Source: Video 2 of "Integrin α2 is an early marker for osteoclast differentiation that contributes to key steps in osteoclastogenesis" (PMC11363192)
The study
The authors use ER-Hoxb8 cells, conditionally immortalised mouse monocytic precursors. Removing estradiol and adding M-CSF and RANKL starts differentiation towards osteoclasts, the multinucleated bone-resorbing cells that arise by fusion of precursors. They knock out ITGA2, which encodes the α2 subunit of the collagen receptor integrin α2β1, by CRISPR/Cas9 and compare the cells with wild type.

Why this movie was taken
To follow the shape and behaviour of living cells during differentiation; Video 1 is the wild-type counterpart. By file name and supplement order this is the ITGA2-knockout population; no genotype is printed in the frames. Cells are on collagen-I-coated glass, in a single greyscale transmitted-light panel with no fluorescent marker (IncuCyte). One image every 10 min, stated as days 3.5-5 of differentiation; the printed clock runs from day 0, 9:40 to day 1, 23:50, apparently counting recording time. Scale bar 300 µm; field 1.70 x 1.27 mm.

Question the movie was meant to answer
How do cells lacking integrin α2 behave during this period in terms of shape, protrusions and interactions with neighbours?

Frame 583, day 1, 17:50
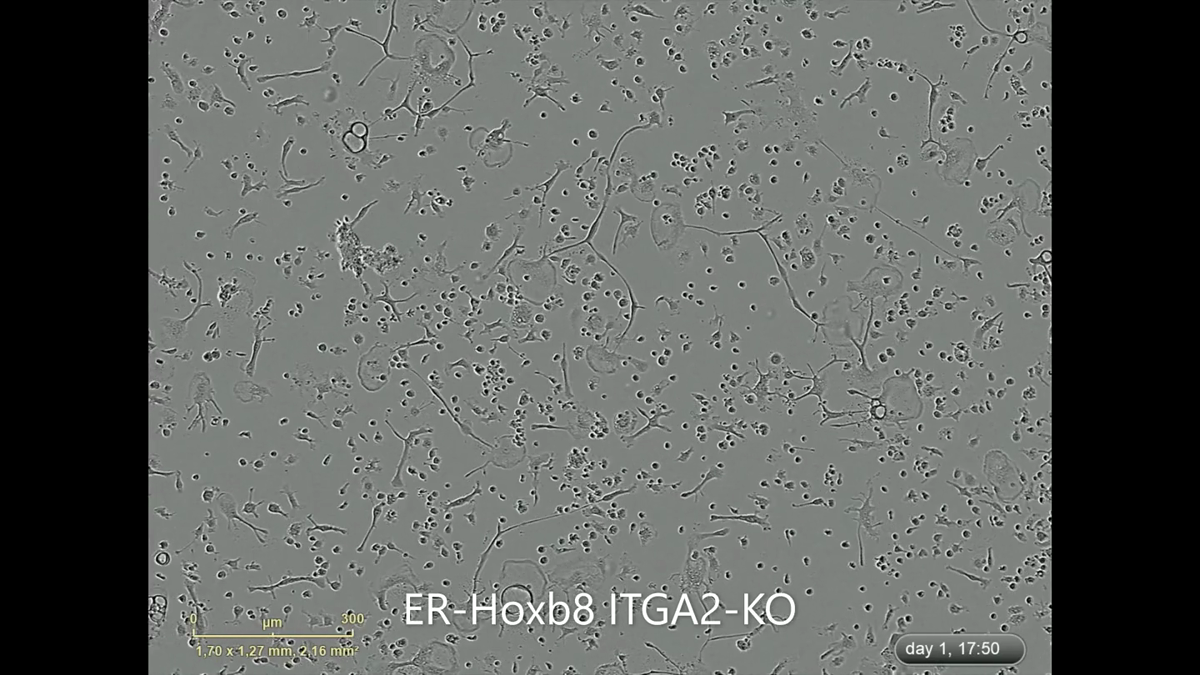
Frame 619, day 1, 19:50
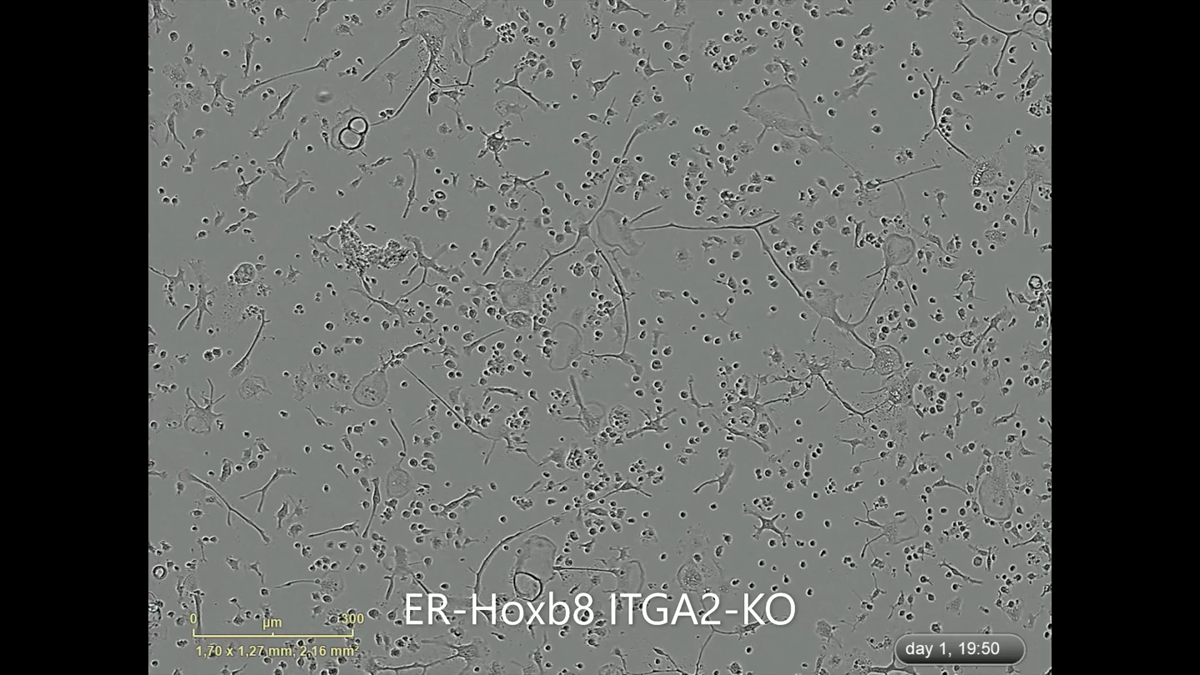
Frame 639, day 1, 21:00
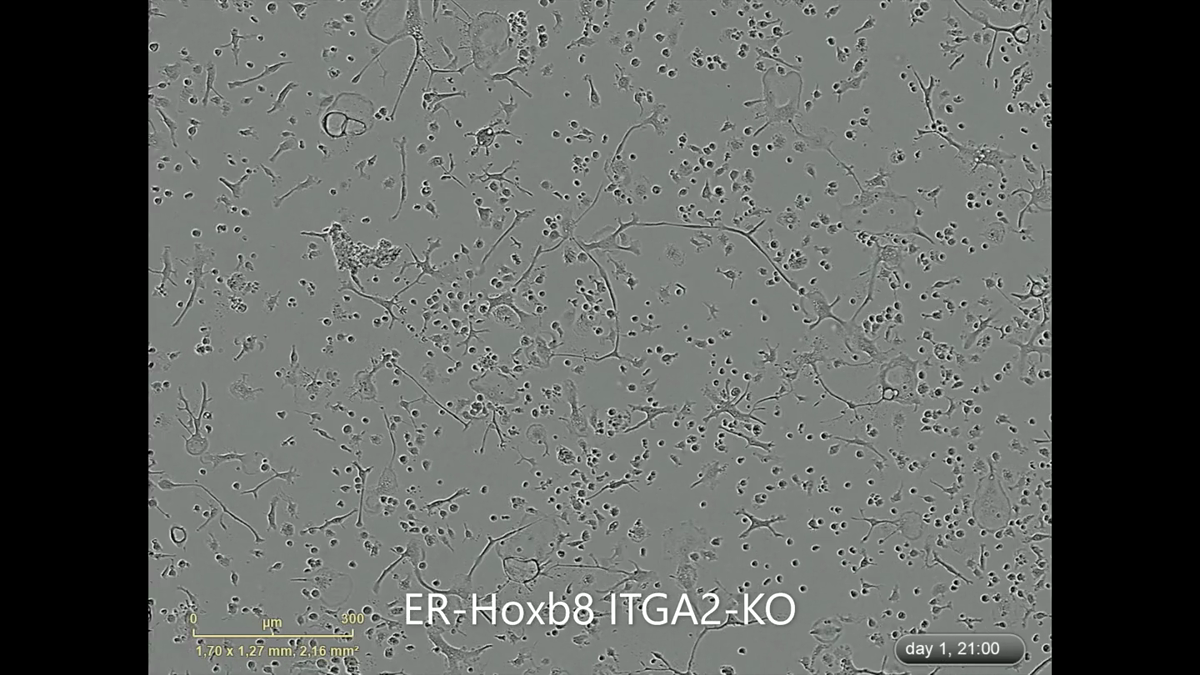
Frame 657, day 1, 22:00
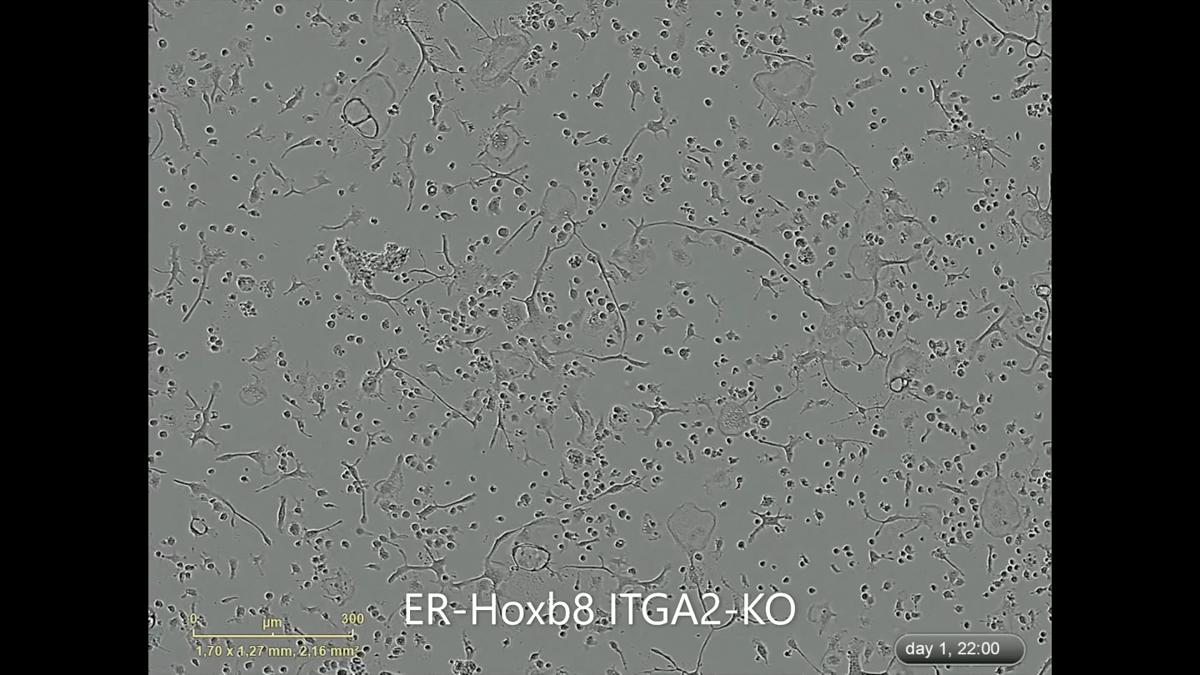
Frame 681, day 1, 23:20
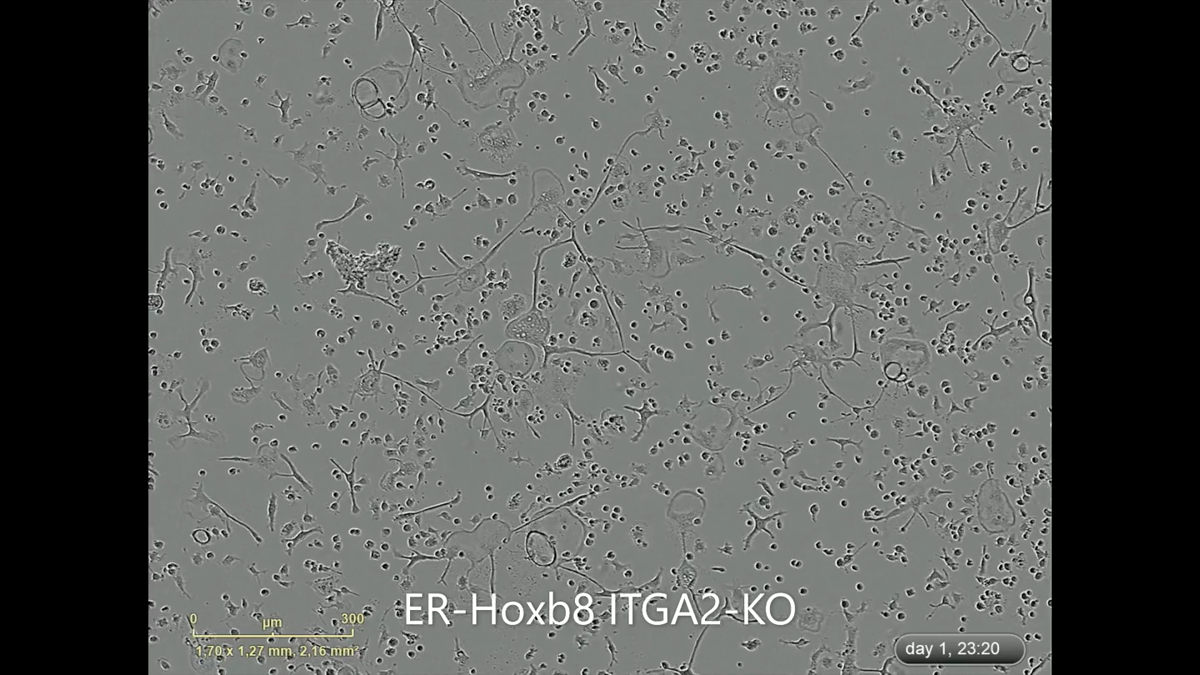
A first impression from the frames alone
Large vesicles vanish within 10 min and re-form at the same site about an hour later. Seen: vesicles on this cell disappear between 19:10 and 19:20 as the cell shrinks to a granular, armed mass. New ones are present at the same place by 20:20 and enlarge at the base of a re-spread sheet. Inference: loss coupled to contraction and refilling coupled to spreading suggests a vacuole that discharges or collapses when the cell contracts, a volume-regulating cycle rather than death. It is one cycle, so chance detachment and replacement are not excluded.

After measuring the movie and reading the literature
Bone-cell precursor empties and refills giant vacuole
In one of eight bubble-bearing bone-resorbing cells followed in a dish, a vacuole about 30 µm across vanished within ten minutes and a new one grew in the same living cell; one normal control cell also lost its vacuole while staying spread, but did not rebuild a large one in the three hours left.

Giant vacuoles are common in both movies and appear, unnamed, in the paper's stills. The question is whether one can be lost and rebuilt in a living cell. I followed eight by eye, four per genotype; one did so completely.

That cell had no vacuole at frame 539. Small vacuoles gathered at the arm base, coalesced by 563 and grew from 14.5 to 29.7 µm by 19:10. By 19:20 the vacuole was gone, without a field-wide focus change. Bright remnants lay there by 19:30, a cluster at about 20:00, a ring at 20:20, and 30.3 µm at 23:50. Arm and debris stayed in place, so it is the same cell. Many frames are repeats, so timing uses the printed clock. The observation stands, though rebuilding starts within tens of minutes rather than an hour.

Coupling to contraction is weaker than proposed. The sheet drew in from about 18:30 while the vacuole still grew, and a ruffled sheet was back by frame 611 (by eye). Another knockout cell retracted to arms and kept its vacuole, though most of its fits failed and the image edge clipped it briefly. One wild-type vacuole fell from 22.7 to 7.9 µm in twenty minutes in a cell that stayed spread. On these few cells contraction is neither sufficient nor required.

Several results count against a cycle. The wild-type cell rebuilt no large vacuole in about three hours, and its vacuole had shown no clear growth. Four of eight cells lost nothing. One wild-type cell rounded up on losing its vacuoles and probably died. A giant wild-type vacuole shrank from 97 to about 63 µm across and returned to about 74, but this is projected area, not volume. Surviving losses were 1 of 4 in each genotype, too few to compare rates.

Seen: coalescence, loss, remnants, rebuilding. Untested: fluid content, origin, exit route, cause. No dye or finer interval exists to separate discharge, rupture into cytosol and fragmentation. 'Volume-regulating cycle' is not supported.

Figure 3, its enlargement, Figures 1 and 5, and the supplement text do not report it; Figures 2, 4 and 6 were not opened. The nearest opened papers describe fusion of small vacuoles into one giant vacuole (PMC11542918), macropinosome shrinkage (PMC9203271) and vacuole rupture or exocytosis (PMC6023832). What remains new is one spontaneous loss and rebuild in an adherent osteoclast-lineage cell. Dextran imaging every 30 s in many cells would decide.

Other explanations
1. Debris, bubble or a second cell as replacement: about 4%. For: 10 min gaps. Against: coalescence inside the cell, remnants.
2. Contraction empties it: about 10% as a general trigger, 25% as a contribution in this cell. For: loss at the end of a retraction. Against: one retracting cell without loss, one loss without retraction.
3. Death: <3% for the focal cell, which re-spread and persisted 4.5 h to the end. A wild-type cell did round up on losing its vacuoles (f651), so loss can accompany death.
4. Focus or display artefact: <2%.
5. Knockout effect on loss: not shown; 1 of 4 against 1 of 4 cells cannot test a rate difference. Giant vacuoles themselves occur in both movies.
6. Contact or fusion with the granular cell above at f603-611: about 10%; outlines are separate again at f611-615.

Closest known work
PMC11542918 (opened), nearest for filling: small macropinocytic vacuoles enlarge and fuse into one giant vacuole in suspended, actin-disrupted MCF-10A cells; vacuole and spread area imaged after reattachment, outcome not in the passages I read. Differs: epithelial, drug-treated, detached.
PMC9203271 (opened), nearest for loss in this lineage: macrophage macropinosomes shrink to about 20% of volume 5-15 min after M-CSF by Na+/Cl- exit. Differs: ordinary macropinosomes, no regrowth of a 30 µm vacuole.
PMC6023832 (opened): acinar-cell endocytic vacuoles rupture or fuse with the plasma membrane. Differs: stimulated, smaller, no refill in passages read.
Abstract only: PMC9630563, PMC9944300, PMC10803372, PMC9344532, PMC7262877, PMC4329815.
Left as new: one spontaneous loss and rebuild of a giant vacuole in an adherent osteoclast-lineage cell. Eight searches found no osteoclast precedent; they cover open titles and abstracts only.

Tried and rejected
The ring detector fires on hundreds of ordinary cells and caption letters, and strict linking missed big vacuoles (six knockout tracks, one wild-type track), so no population rate is given; the 8 cells were picked by eye. One script returned nothing and was rewritten. Upper-right knockout cell: segmentation failed in most frames and the image edge clips its vacuole at f603-611, so retention rests on images plus five to six fits of 22-24 µm. Wild-type top cell: many failed fits before the loss. Wild-type right-hand cell, f441-477: a coarse-sampled 'refill' proved to be a wall-contrast change with vacuoles present, not counted. Wild-type giant vacuole: also swings 73.6 to 61.8 to 80.2 µm at f523-547 and 95 to 86 to 97 at f595-619, but its outline changes shape and only projected area is known, so these are not proof of volume change. Focal rim score is 0 at f571, 631 and 635 although a ring is visible, from the radius cut-off.

